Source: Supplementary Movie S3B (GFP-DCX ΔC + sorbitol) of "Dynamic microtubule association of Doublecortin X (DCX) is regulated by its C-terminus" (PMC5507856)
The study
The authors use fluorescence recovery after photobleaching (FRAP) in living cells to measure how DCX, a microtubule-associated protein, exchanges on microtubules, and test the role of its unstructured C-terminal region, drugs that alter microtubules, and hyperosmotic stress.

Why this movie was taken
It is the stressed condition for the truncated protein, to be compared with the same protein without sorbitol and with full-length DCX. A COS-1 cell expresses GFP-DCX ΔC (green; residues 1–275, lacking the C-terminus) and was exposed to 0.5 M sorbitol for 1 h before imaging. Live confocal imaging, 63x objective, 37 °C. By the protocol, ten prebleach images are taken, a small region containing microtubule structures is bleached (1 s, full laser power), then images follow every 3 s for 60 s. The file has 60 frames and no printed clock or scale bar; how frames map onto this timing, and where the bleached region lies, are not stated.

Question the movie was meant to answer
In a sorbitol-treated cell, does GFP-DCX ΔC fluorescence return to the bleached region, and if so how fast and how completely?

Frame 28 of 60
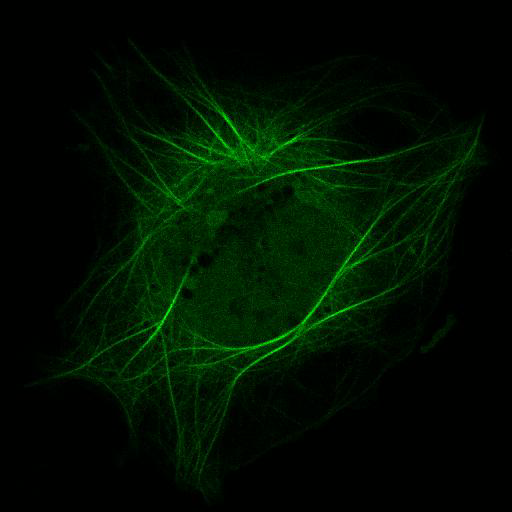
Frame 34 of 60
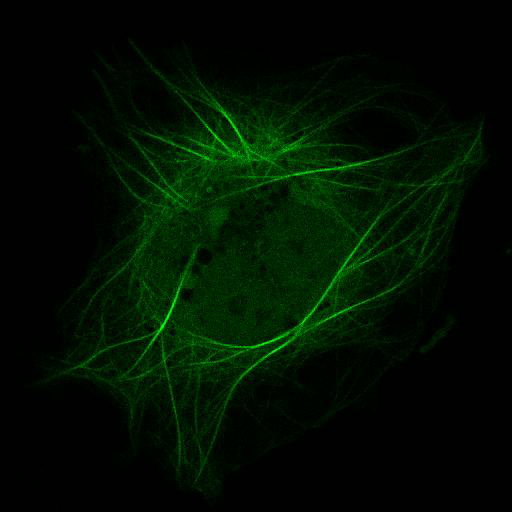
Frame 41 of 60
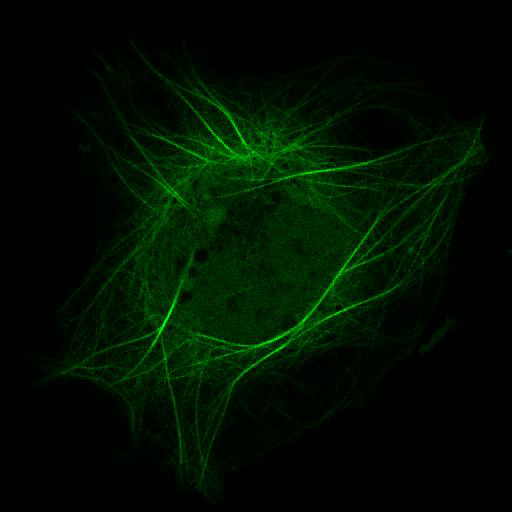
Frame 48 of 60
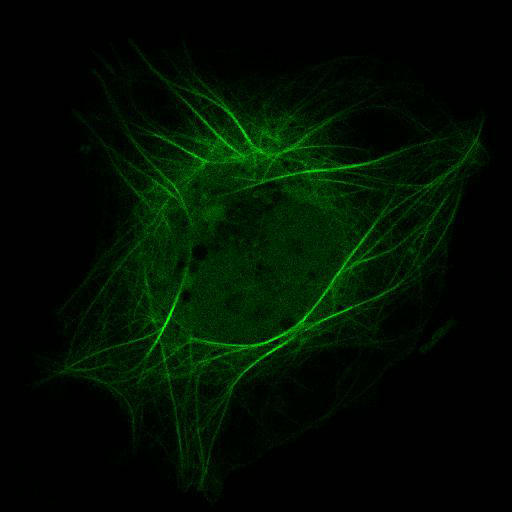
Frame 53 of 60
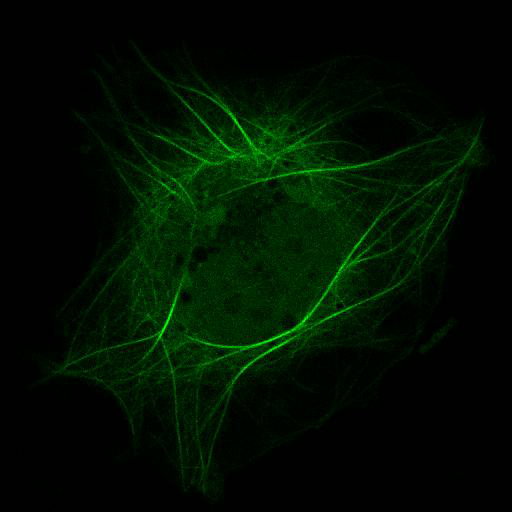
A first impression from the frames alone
Crossing microtubule strands zip into one bundle, which then curls around the nucleus. Loosely crossed strands draw into a tight pair by about frames 38 to 42. Its inner end first points at the nucleus, then turns downward and bows into a hook by frames 48 to 51. The order, gathering before bending, suggests lateral crosslinking followed by force on the bundle's end or side. In other work DCX can bundle microtubules, while motors and cortical forces bend them. Seeing this an hour into 0.5 M sorbitol means the network is not mechanically arrested.

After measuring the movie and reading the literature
Microtubule strands merge, part, and one bends
In one sorbitol-treated cell, two neighbouring strands of microtubules appeared to run together twice and come apart twice, and as they last parted one of them bent into a hook beside the nucleus, so in this cell the network was still moving.

What could not be tested comes first: whether the strands touch, what moves them, and whether delta-C or sorbitol matters. That needs z-stacks, labelled tubulin, motor inhibition and more cells. What follows is one strand pair in one cell.

Left of the bright convergence, two GFP-DCX delta-C-labelled strands do run together, and a hook does form beside the nucleus, but the reported order is not right. One peak dominates across the strands at about frames 14-31; two stand 5-7.5 px apart in 8 of 8 frames at 32-39; one dominates in 6 of 6 frames at 40-45; and two part in 8 of 8 frames from 46, reaching about 10-11 px. Weak second peaks in 10 of 13 frames at 16-28 make the first merger less certain. Farther out the strands stay apart.

The hook belongs to the upper strand, A. Its inner end swings from about 45 to about 15 degrees from vertical between frames 40-44 and 51-52 (a noisy trace), while B stays almost straight. The pair parts as the hook forms, which opposes the idea of a stable, crosslinked bundle pulled as one. A transverse strand seems to meet A's knee at 49-51; that it pulls A aside is a guess.

Drift and focus do not account for A moving relative to B. One optical plane cannot separate contact from passing at different heights. Summed brightness did not change between the parted and merged periods 32-38 and 40-45, as overlap would give, but the measure wanders elsewhere and settles nothing. Timing is probably 3 s per frame, though the movie key says 1 frame/s.

The full event was seen in 0 of 5 other movies, sampled rather than searched completely; one, WT + sorbitol, shows two faint bands approaching. This cell looks the most mobile, but GFP-tubulin with sorbitol is nearly still. So 'not arrested' holds for this cell alone.

The paper measures DCX exchange, not strand motion. Figs 2, 5, 6 and S1 were looked at; Fig. 5C probably ends before the hook. Bundles that merge, bend and come apart are known in a purified kinesin system. What remains new is only this instance in a living cell. The best reading is ordinary movement of flexible strands under force, with possible, unproven, reversible contact.

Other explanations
1. Strands at different heights passing within one optical section without touching (about 20% alone): fits unchanged summed brightness between neighbouring periods; several frames of alignment favour contact only weakly. Not excluded without z-stacks.
2. Focal or stage drift as the whole cause (under 5%): sharpness stable, drift about 2 px or less, while A moves about 10 px relative to B.
3. Stable crosslinking, then force on the joined bundle (about 5%): opposed by parting of A from B in 8 of 8 frames as the hook forms.
4. Change of partner, a detail compatible with the best reading (about 15%): a transverse strand from near (205,163) sharpens at 40-44 and meets A's knee near (180,180) at 49-51 by eye; one instance, no measurement.
5. Growth of A's inner tip: contrast at y=222-232 rises to about 12-15 at frames 47-52 against 1-11 before; no tip marker, and A could simply have swung into that place.
6. Bleach damage: bleached area x 219-284, y 130-164 lies outside these strands, about 40 frames before the hook; unlikely.

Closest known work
Nearest opened: PMC9730755 (passages), kinesin-driven microtubule bundles in vitro that bend, buckle, merge by sliding and come apart. Same: merging, bending and disassembly of bundles. Differs: purified, PEG, bundles 100-300 um long, no DCX. Left as new: only the instance, one pair in one living delta-C + sorbitol cell that merges, parts and bends.
PMC9122500 (passages): DCX self-association through its C-terminal regions; a double-NDC construct bundles more than WT, while no bundling was seen in its own assay. Same protein; differs: purified and no strand motion.
Not opened, abstracts only: PMC5478281 (axon shafts zipper and unzip), PMC8896832 (cortical dynein moves microtubules in fly nurse cells). Searches reach titles and abstracts only, so absence in print is not established.

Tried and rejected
Integrated brightness as a test of contact against overlap: inconclusive, since background dominates. Ridge tracing as sole evidence: jumps strands. My earlier wording 'one peak in most frames 16-28' depended on the threshold; weak second peaks are now reported. My earlier statement that WT + sorbitol had no kymograph: now run, one slow approach seen. Motion ranking across movies: a 5 px shift control returned 5 px, but mismatches, scale and one cell per condition make it a lead only. Joining of the hook to the bundle below: no matching rise at y=234-244, so not shown. Sorbitol raising motion: GFP-tubulin + sorbitol moved 0-1 px, not supported.

